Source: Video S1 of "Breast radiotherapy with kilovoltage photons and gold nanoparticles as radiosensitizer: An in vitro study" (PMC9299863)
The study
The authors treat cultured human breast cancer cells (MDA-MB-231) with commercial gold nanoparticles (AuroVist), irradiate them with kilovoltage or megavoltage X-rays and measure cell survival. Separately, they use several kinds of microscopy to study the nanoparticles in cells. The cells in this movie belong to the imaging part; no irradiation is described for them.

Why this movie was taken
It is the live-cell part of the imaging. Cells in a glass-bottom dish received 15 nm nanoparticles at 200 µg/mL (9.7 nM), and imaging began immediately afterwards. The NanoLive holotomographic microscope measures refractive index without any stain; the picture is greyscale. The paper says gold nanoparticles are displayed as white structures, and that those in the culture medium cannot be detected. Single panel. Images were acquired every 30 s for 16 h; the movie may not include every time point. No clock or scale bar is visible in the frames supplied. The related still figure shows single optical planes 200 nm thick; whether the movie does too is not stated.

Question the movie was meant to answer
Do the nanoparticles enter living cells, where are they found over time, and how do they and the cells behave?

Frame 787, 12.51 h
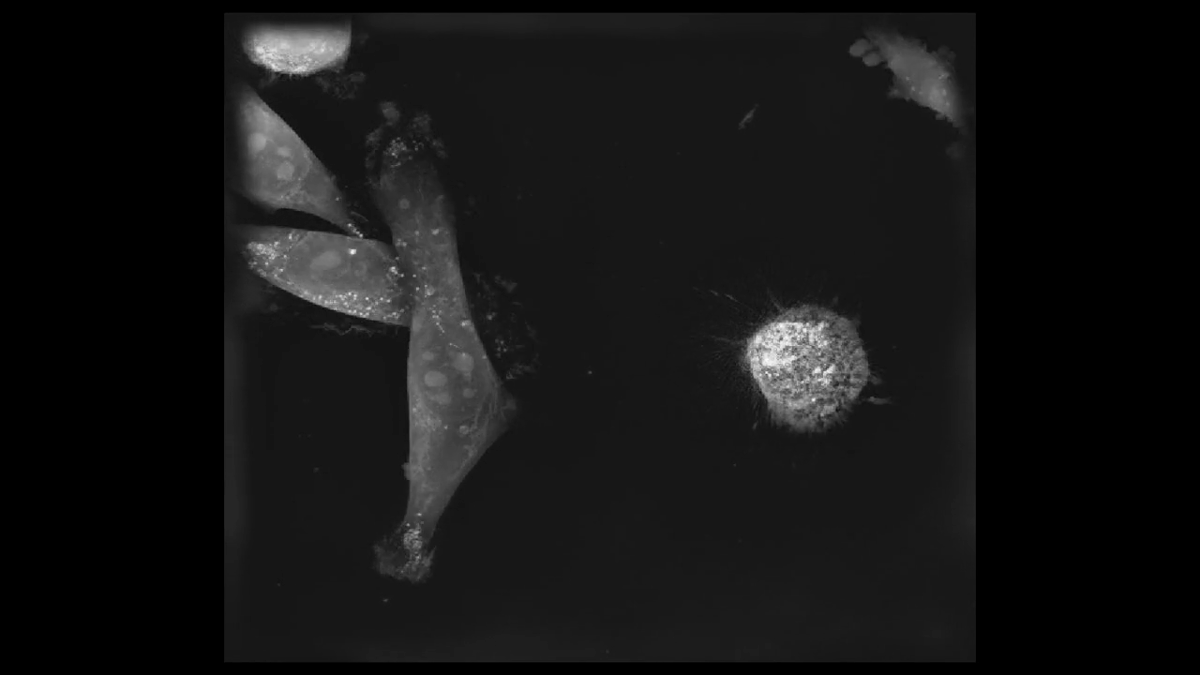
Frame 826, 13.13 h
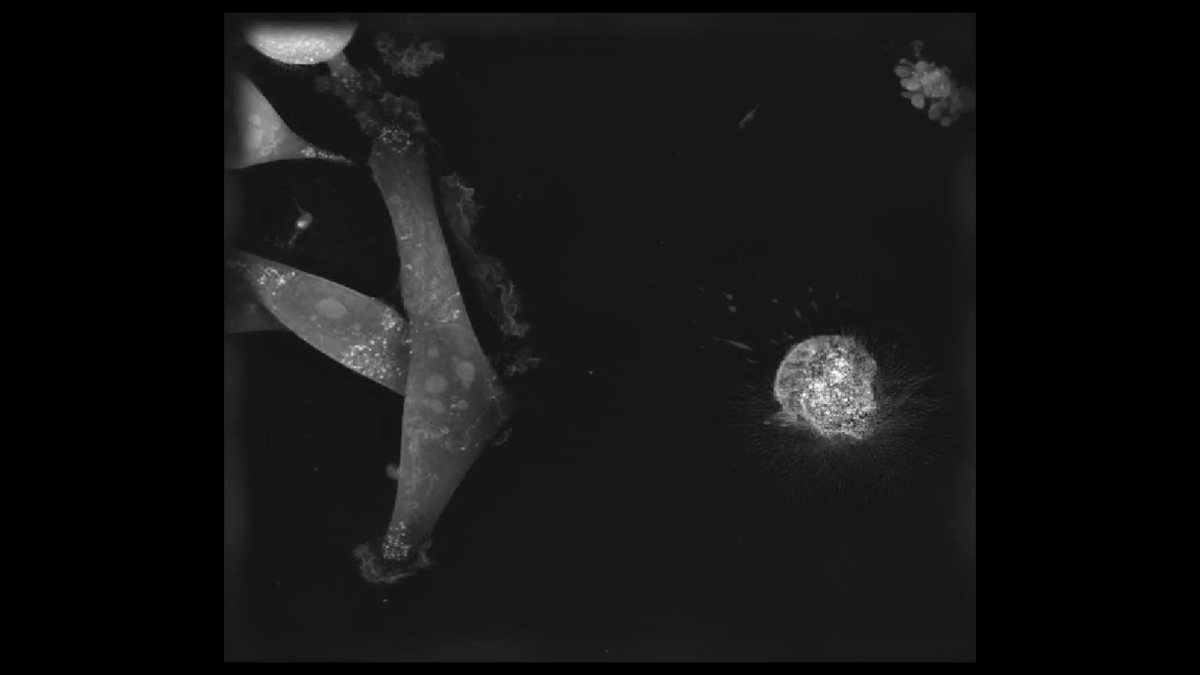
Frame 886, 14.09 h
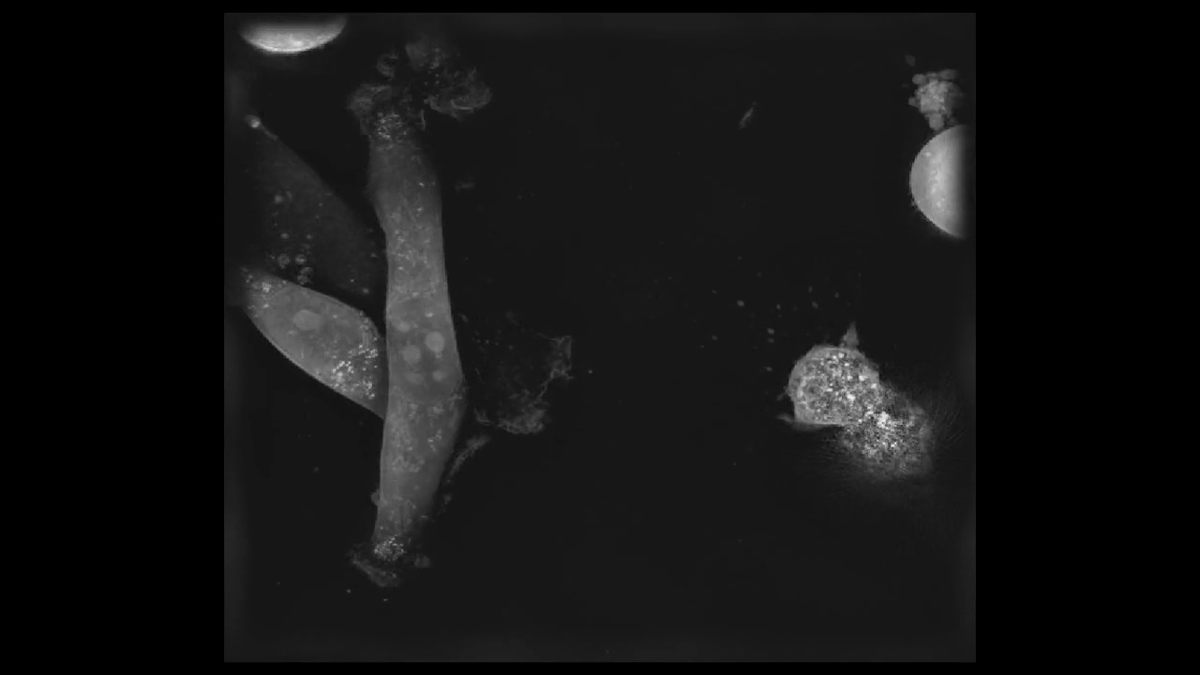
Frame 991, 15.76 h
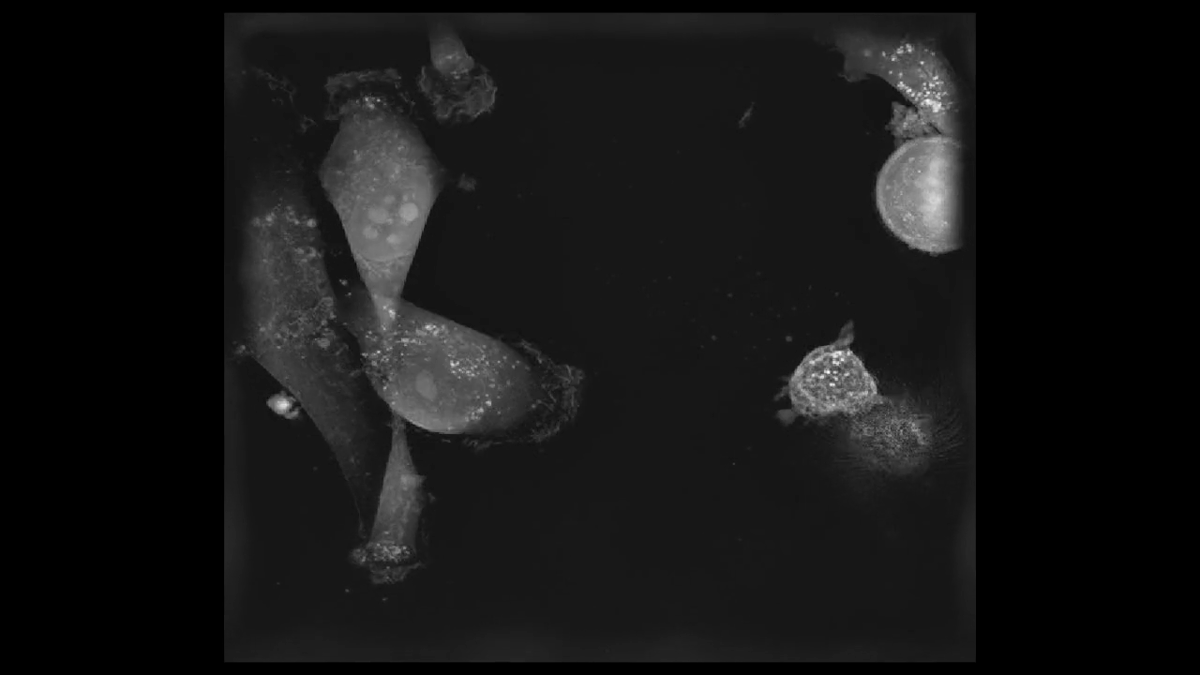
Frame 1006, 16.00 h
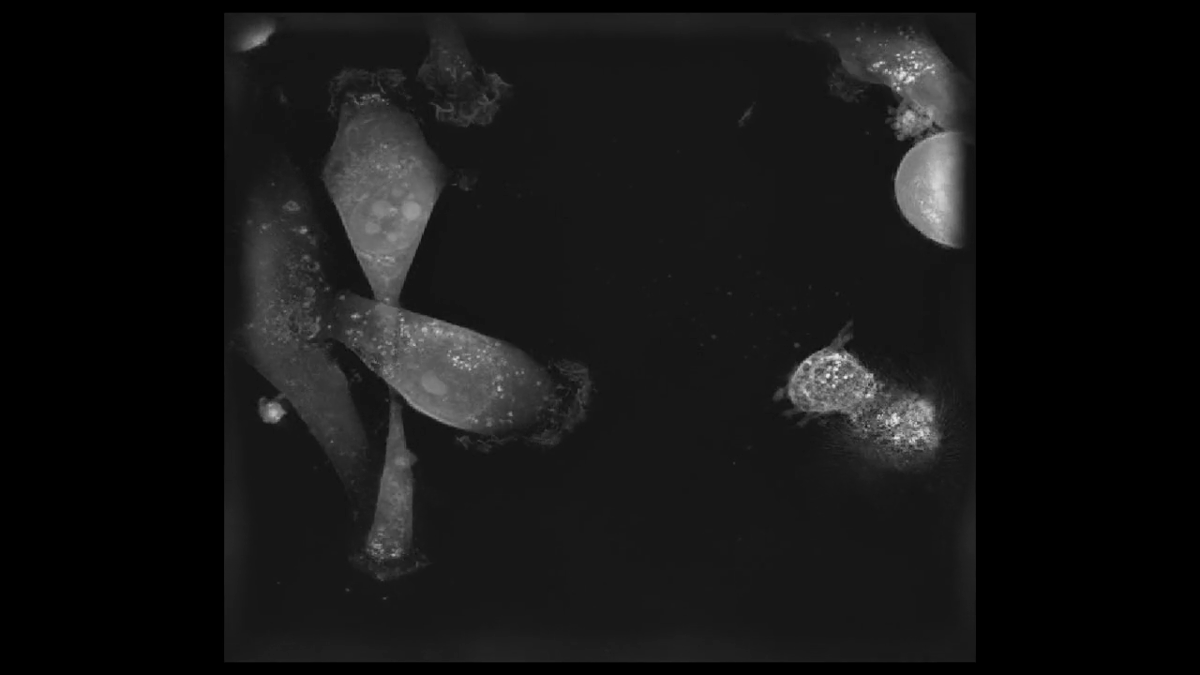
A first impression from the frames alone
A vacuolated, apparently failing cell splits into two bodies on a mitosis-like schedule. Seen: the nuclear region loses definition after 12.02 h, the cell is round by about 12.5-12.9 h, a constriction separates two lobes by 13.77 h, and they are nearly equal by 14.09 h. Neither shows clear chromosomes, a nucleus or respreading by 16.00 h, whereas the spindle cell's daughters showed nuclei and fresh spreading within about an hour. Inference: a stressed cell may have entered mitosis and cleaved without recovering, or a dying cell may have pushed out one giant lobe. Fragments able to exclude chromosomes would be a different outcome from the blebbing death nearby.

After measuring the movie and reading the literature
Stressed cancer cell rounds, slowly becoming two bodies
One bubble-filled breast cancer cell shrinks, rounds up and over one to two hours becomes two joined bodies, one of them drifting in and out of focus; its slow pace is unlike the one healthy division in the same movie, but the movie cannot show whether it was dying or where its DNA went.

First, the limits. This is 1 cell in 1 movie, compared with 1 normal division. The tests that would settle it (DNA, furrow proteins, membrane integrity, optical planes) cannot be run here. The one available, a search for a chromosome plate, failed its control: a plate injected into the rounded cell stayed well below native texture. Absence of visible chromosomes is therefore not evidence.

What is seen: the right-hand cell fills with dark vacuoles from about 10 h, its nuclear region becomes smaller and brighter, and it draws in after 12.4 h. The nuclear outline is lost as it rounds. From about 13.1 h a second body emerges at its edge, and neither respreads by 16 h. There are no splices.

The 'mitosis-like schedule' fits loosely. The reference neck falls to 0.17 of the smaller lobe in about 4 minutes, with plates visible by eye. The vacuolated cell's median is still about 0.9 over 13.6-13.9 h and about 0.5-0.6 over 14.8-15.1 h. Separation at 13.77 h is too early, and 'nearly equal' depends on threshold (0.86, 0.83, 0.39). Against my reading, some late frames reach 0.25-0.35 at the highest threshold, and the reference itself re-widens to about 0.5 within 20 minutes. Speed is the firmer contrast, with one reference only.

Lobe 2 is poorly imaged: its brightness changes 19% per frame pair against 3% in lobe 1 and 1.7-4.6% in two other round cells. It is probably raised and moving through focus, so part of the neck may be projection. The rounded body has about half the reference's estimated volume, and the two lobes together 1.08-1.17 of it, which does not firmly exclude added material.

Best account, about 70%: a stressed, probably dying cell extruded one large lobe, or its bulk rose off an anchored remnant. Abortive mitosis about 18%, landed cell 9%, artefact 3%. Cause is untested: there is no untreated movie. A neighbour blebbing from about 12.4-12.5 h is a coincidence of two cells.

The paper reports this cell's vacuolization as stress; all six figures were opened and none shows the later stage. Large single blebs are known (PMC3206950), as is splitting of a dying cell (PMC12632748). What remains is one ambiguous new instance, of modest interest.

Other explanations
1. Stressed cell entered mitosis and cleaved, or tried to, without recovering: about 18%. For: rounding, loss of nuclear outline, two lobes of similar projected size at low thresholds. Against: slow constriction compared with the single reference, prior condensation and vacuolation. A plate would not have been detected, so not excluded.
2. Main body tipping in depth off an anchored remnant, the neck partly a projection: included in the best explanation. For: a bright circle inside the disc at 12.88-13.04 h shifts toward where lobe 2 emerges. Not separable without optical planes.
3. Floating cell or debris landing: about 9%. For: floating bodies cross the field; two-lobe volume is a median 1.08-1.17 of the rounded body (range 0.43-1.33), so a small addition is not excluded (sphere model, focus-limited). Against: gradual emergence from the body's edge.
4. Splice or contrast artefact creating the second body: about 3%. Against: no jump, stable controls, persistence for over 2 h.

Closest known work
NEAREST, PMC3206950 (opened): rounded living COLO 320DM cells push out one large cytoplasmic bleb, in plane or tilted in z, that can trap nuclear buds; also induced by camptothecin. Same: one large protrusion from a rounded cell. Differs: serum blebs arise in minutes and were not apoptotic; DNA and lamin labelled. Left as new: only that one vacuolated, gold-exposed MDA-MB-231 cell did something similar over hours, label-free.
PMC12632748 (opened): asymmetric splitting of the dying C. elegans linker cell. Same: a dying cell makes two fragments. Differs: in vivo, engulfed, markers.
PMC12384366 (opened): label-free HeLa death, with contraction, spikes and blebs; no single giant lobe in the passages read.
PMC11174527 (opened): holographic tomography of death states in fixed SH-SY5Y cells; no splitting in the passages read.
PMC6922317 (opened): holotomography of normal mitosis with rounding and respreading.
PMC5199013 (search abstract only): vacuolating paraptosis in MDA-MB-231.

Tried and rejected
Chromosome-plate filter with injected control: no power, discarded (an earlier run, a check, returned nothing). Equal lobe area as evidence of cleavage: threshold-dependent. Late neck width: unreliable because lobe 2 fades. Volume conservation as proof against a landed cell: 1.08-1.17, too imprecise. Following the nucleus into one lobe: outlines inside lobe 1 at 14.4-16 h may be a nucleus or an overlapping edge. Splice check negative. Projection check: only weak dark halos near cells (0.1 percentile 17-19, background 22-23), compatible with a projection but not proof. Searches for giant blebs, death in mitosis and splitting dying cells: no match in this system among the hits.

